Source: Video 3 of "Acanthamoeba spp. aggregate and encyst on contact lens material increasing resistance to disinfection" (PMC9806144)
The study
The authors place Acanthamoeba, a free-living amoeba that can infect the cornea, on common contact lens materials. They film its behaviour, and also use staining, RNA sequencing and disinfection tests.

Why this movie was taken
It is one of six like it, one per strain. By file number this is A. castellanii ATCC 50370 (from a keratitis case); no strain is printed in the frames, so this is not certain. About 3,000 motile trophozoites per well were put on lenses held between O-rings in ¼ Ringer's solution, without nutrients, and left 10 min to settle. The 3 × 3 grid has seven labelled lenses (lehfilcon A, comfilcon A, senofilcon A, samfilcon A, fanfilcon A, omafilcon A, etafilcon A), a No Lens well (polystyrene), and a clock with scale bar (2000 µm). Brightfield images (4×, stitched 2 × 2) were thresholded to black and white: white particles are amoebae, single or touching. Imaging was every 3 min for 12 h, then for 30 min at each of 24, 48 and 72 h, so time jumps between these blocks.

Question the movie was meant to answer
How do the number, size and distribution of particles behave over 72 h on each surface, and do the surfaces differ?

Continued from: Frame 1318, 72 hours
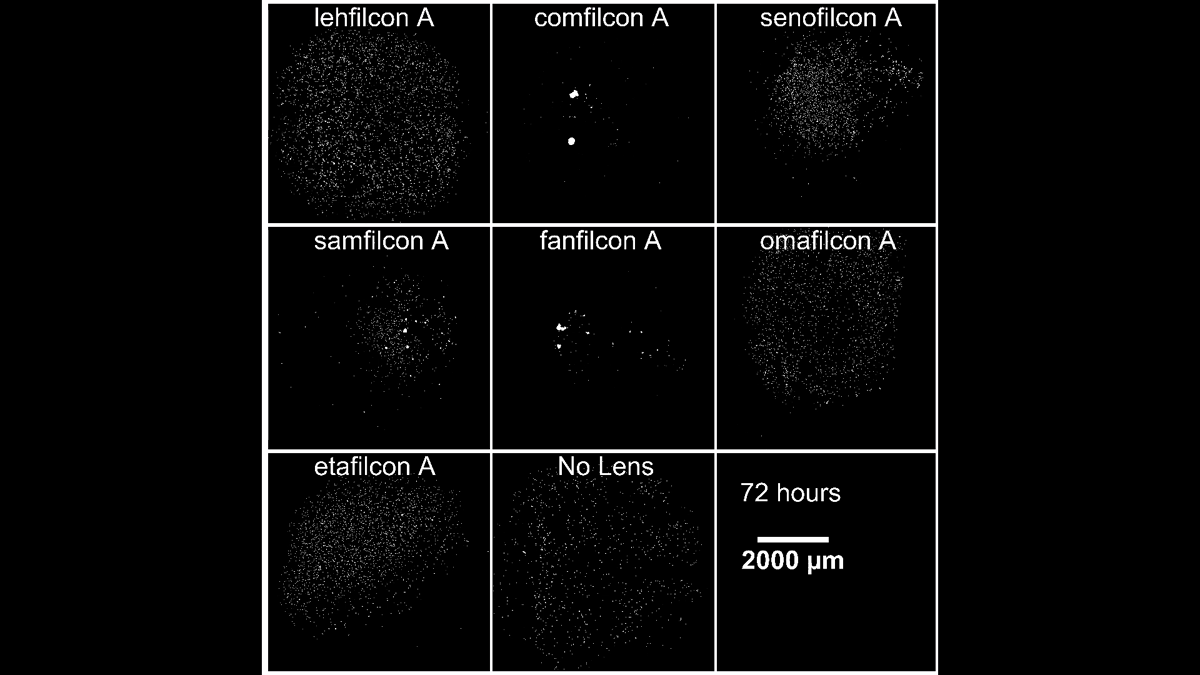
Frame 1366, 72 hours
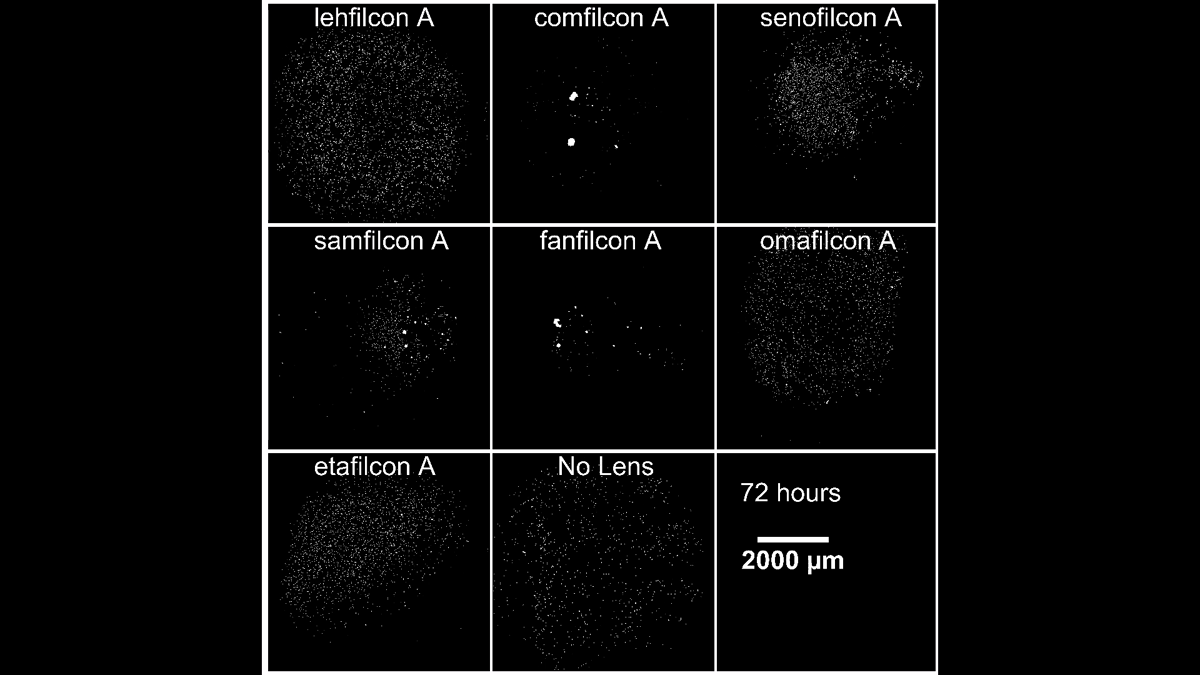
Some amoebae are still motile at 72 hours, because the lobed aggregate on fanfilcon A reshapes within this half-hour. Its sideways lobes gradually swing into an upright hook and its bulk creeps roughly 100 µm away from the compact cluster below, which stays put, so lens sliding cannot explain it. The aggregate neither splits nor rounds up. I attributed its shape to slow rearrangement, but uneven pulling by edge cells that still grip the lens now fits better, and wholesale encystment there is unlikely.

On comfilcon A, the upper mass briefly becomes oval and then lobed again, while the lower one stays compact. More specks become detectable around them, and a small group appears to one side, probably cells meeting locally or coming into focus; the large masses show no matching loss.

Samfilcon A keeps its small clusters among separate cells. Lehfilcon A, senofilcon A, omafilcon A, etafilcon A and polystyrene cells stay dispersed. Cohesion is therefore surface-dependent but still dynamic after three unfed days; without replicates here, lens shape and local density remain possible contributors.

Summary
Acanthamoeba trophozoites crawl over each surface, meet neighbours, and either stay together or part, probably depending on grip on the material, cell-cell cohesion and local density. They begin as dispersed small particles (00:00). Settling or improved detection raises counts within 33 minutes, too fast for division, and loose groups form on several lenses by about 01:12. By 02:21 cells draw into compact clusters on comfilcon A, fanfilcon A and samfilcon A. Comfilcon A clusters fuse in steps into one round mass by 10:54, while samfilcon A releases many cells around a few surviving clusters. Senofilcon A masses repeatedly join and part until about 12 hours, and cells there are mostly separate at 24 hours. Early groups on lehfilcon A and etafilcon A disperse within hours. Omafilcon A's rim clumps grow until about 05:00, then loosen. Polystyrene cells stay separate, although by 02:21 about a fifth gather in one straight band. Large clusters persist on comfilcon A and fanfilcon A at 72 hours, with some still moving, so starvation alone neither forces clustering nor stops all motility.

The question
The movie answers this partly. The surfaces clearly differ in these wells: on comfilcon A and fanfilcon A, particles become few, large and widely spaced (07:27, 24 and 72 hours). Samfilcon A is mixed, with small clusters among separate cells. Senofilcon A aggregates only temporarily (large mass at 07:27, gone by 24 hours). Lehfilcon A, etafilcon A, omafilcon A and polystyrene end with many small, dispersed particles, despite early groupings on some lenses (01:18). Numbers are least secure, because focus, lens movement and thresholding change detection, as in samfilcon A's sudden loss at 01:15, and clusters hide their cell count. One well per material and long unfilmed gaps limit this movie alone. In three companion movies of other strains (Supplementary Videos 1, 2 and 4), comfilcon A again gives large clusters and lehfilcon A and polystyrene stay dispersed, which supports a material effect. Samfilcon A clusters far more strongly in all three, and omafilcon A varies, so strain or well also matters.

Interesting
1. Comfilcon A clusters linger about 280 µm apart, then close the gap in minutes, fuse and round up like slow liquid drops (09:42–10:54). Their projected area falls by about a fifth, as expected for three-dimensional masses of constant volume. Yet a two-lobed mass at 24 hours keeps its shape. Cells may become less motile or more tightly bound with age. I am confident of the shapes and areas, unsure of the cause. Tracking sparsely labelled cells inside clusters in depth, with actin inhibition and cyst-wall staining, would test it.

2. Aggregation can reverse: senofilcon A masses form and break repeatedly, and samfilcon A clusters release cells by 04:00. In Supplementary Video 7, a spheroid made on comfilcon A and moved to lehfilcon A sheds most of its cells as crawling amoebae, leaving a small rounded core. Lens grip may therefore compete with cell-cell contact. I am fairly confident of reversal, less so of each senofilcon A swing, since focus and threshold could exaggerate them. High-magnification tracking, plus mannose to block the mannose-binding protein, would help separate adhesion from mere contact.

3. Whole aggregates on fanfilcon A creep 100–170 µm in half an hour, even at 72 hours, while neighbours stay put. Edge cells may tow them, perhaps letting clusters find one another. I am fairly confident of the movement, less of the mechanism. Traction-force imaging and bead tracking, to exclude flow, would test it.

